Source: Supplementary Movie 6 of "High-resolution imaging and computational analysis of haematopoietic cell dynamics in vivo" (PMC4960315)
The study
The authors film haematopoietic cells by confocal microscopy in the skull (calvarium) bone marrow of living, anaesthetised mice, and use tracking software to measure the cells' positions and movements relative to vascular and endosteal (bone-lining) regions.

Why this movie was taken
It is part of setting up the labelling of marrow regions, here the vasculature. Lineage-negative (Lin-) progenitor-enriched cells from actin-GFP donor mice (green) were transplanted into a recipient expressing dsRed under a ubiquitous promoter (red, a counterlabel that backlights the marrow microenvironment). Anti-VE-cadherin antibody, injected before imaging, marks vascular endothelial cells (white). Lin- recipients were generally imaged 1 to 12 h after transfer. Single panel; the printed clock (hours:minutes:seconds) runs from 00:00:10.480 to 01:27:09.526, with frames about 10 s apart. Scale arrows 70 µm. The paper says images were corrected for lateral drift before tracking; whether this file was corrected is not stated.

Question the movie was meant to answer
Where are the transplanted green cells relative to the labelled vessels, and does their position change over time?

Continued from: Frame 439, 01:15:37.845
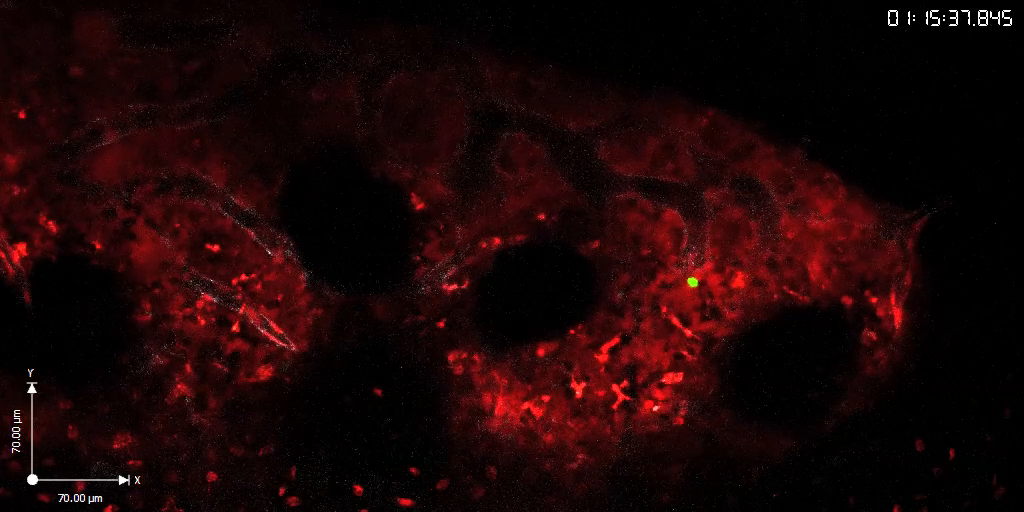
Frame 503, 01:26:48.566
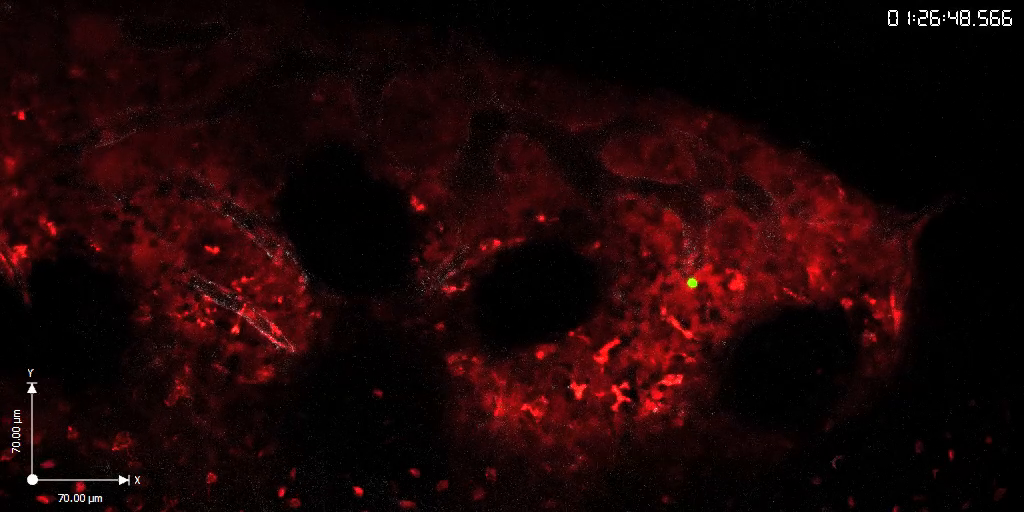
The donor cell remains held beside the VE-cadherin-lined channel after almost 87 minutes, having moved less than about 1 µm in the last 11. The branched host cells shift only about 1 µm, so no crawling is resolved. Its slightly flattened edge rounds up within minutes and then stays smooth, so the unevenness was not sustained shape-probing.

For this one cell, the movie therefore shows stable residence beside a vessel, without visible migration, division or release. Adhesion to endothelium or stroma remains the best guess. Its side of the wall is not proved, but each plane that shows the wall clearly places the cell at its marrow side.

By the end, the lumen leading to the cell blurs and more osteocyte-like cells appear in the bone beyond the marrow edge, while the short labelled vessel keeps its walls. That fits slight focal drift rather than vessel regression. A small VE-cadherin clump among the branched cells dims by about a third but is still present. The second donor signal does not return, leaving that cell's fate open.

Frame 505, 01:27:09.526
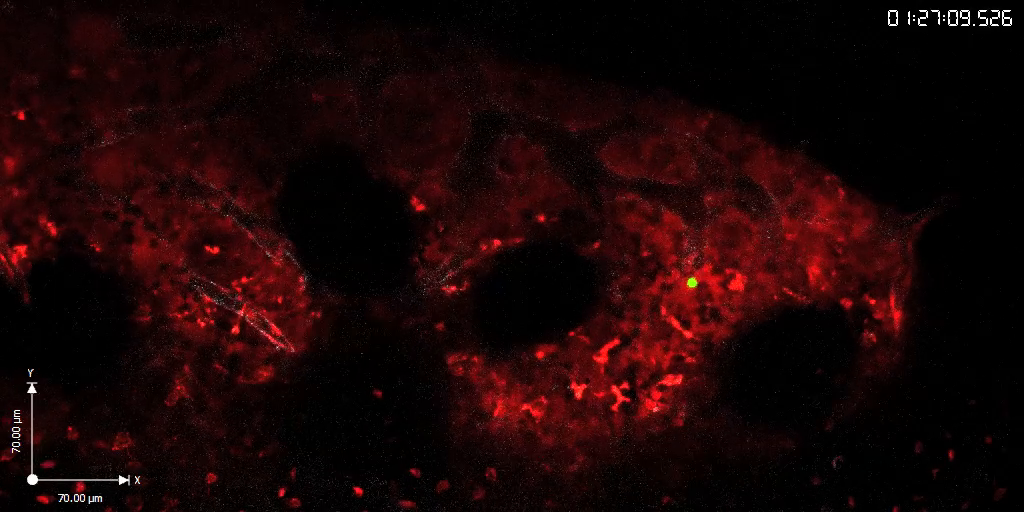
The marrow does not visibly change over these last 21 seconds. The donor cell stays compact and smooth-edged beside the VE-cadherin-lined channel, with unchanged spacing to the endothelial speckle just above it and to the branched host cells deeper in the marrow. The movie therefore ends with this cell still retained beside a vessel after 87 minutes. Adhesion remains the best guess, but the molecules holding it are not shown, and its position on the marrow side of the wall is likely rather than proved. One quiet cell also cannot tell us how typical this behaviour is of the transplanted Lin- population.

The small VE-cadherin clump among the branched host cells is still visible at the same brightness. It may be an obliquely cut vessel or antibody taken up by a macrophage. The second donor signal remains undetected.

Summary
Transplanted Lin- cells reach marrow through the blood and, in other work, are held by endothelial adhesion molecules and CXCL12. Here, VE-cadherin-lined vessels thread dsRed-positive host marrow between dark voids that are probably bone. From 00:00:10 to 01:27:09, one actin-GFP donor cell stays beside a vessel wall. It shifts about 20 µm in the image, but the tip of a distant short vessel shifts almost identically, so nearly all of this is tissue drift; roughly 1–2 µm is left, near the measurement limit. The cell stays compact, briefly lobes before 29:31, and shows no lasting protrusion, division or release. Between 34:14 and 34:35 the focal plane steps to another depth and comes only partly back. At 34:24 the vessel is seen to continue past the cell, with a lumen about twice the cell's width. Apart from this step, focus creeps slowly: a dim second donor signal beside the short vessel fades, returns at the step and fades again, so its fate is unknown. Branched host cells stay in place. Adhesion is the likeliest explanation for the retention.

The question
The movie answers this partly. The bright donor cell lies within a few micrometres of labelled endothelium, probably on the marrow side of the wall, and this position does not detectably change over 87 minutes. The frames at 00:00:10, 00:29:31, 01:04:27 and 01:27:09 show the constancy clearly, because the cell and vessel landmarks shift together. The frames at 00:34:24 and 00:34:45 best show the position: the wall runs along the cell's vessel-facing edge and the lumen passes beyond it. They also show why one plane is not enough, since the vessel's apparent end depends on depth. A cell embedded in or crossing the wall is not excluded. The second signal lies near a short vessel at 00:00:10 and 00:34:45, but cannot be followed throughout. Two cells cannot represent the population.

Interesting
First, the donor cell stays against one stretch of vessel wall, 30–40 µm from where that vessel joins a wider one. In a companion movie another donor cell rolls about 60 µm along endothelium in two minutes, so this one is in a different state. Adhesion to endothelium or stroma could hold it; trapping in the vessel is less likely because the lumen is wide. The location is fairly certain; the mechanism is a guess. Z-stacks with an injected dextran would settle the side of the wall, and VCAM-1/α4-integrin blockade would test adhesion.

Second, VE-cadherin clumps appear among branched host cells without clear walls. One is bright in the opening minutes and again from 34:24, then fades; another grows brighter toward each later, differently focused stretch and is clearest around 01:04:27. Focus therefore probably explains their coming and going. They could be obliquely cut vessels or antibody taken up by macrophages; I have low confidence in either. F4/80-positive cells in a companion movie are similarly branched and stay in place, which makes macrophages plausible hosts. An isotype-control antibody, a macrophage reporter and z-stacks would discriminate.

Third, some rounded, evenly dim dsRed regions, roughly 35–70 µm across, are bordered by VE-cadherin, clearest at 00:00:10 and 00:34:45. Marrow islands between looping vessels are likeliest, but fat cells or bone-shadowed tissue are possible. Their outlines vary with focus, so confidence is low. A lipid dye and second-harmonic imaging of bone collagen would test this.

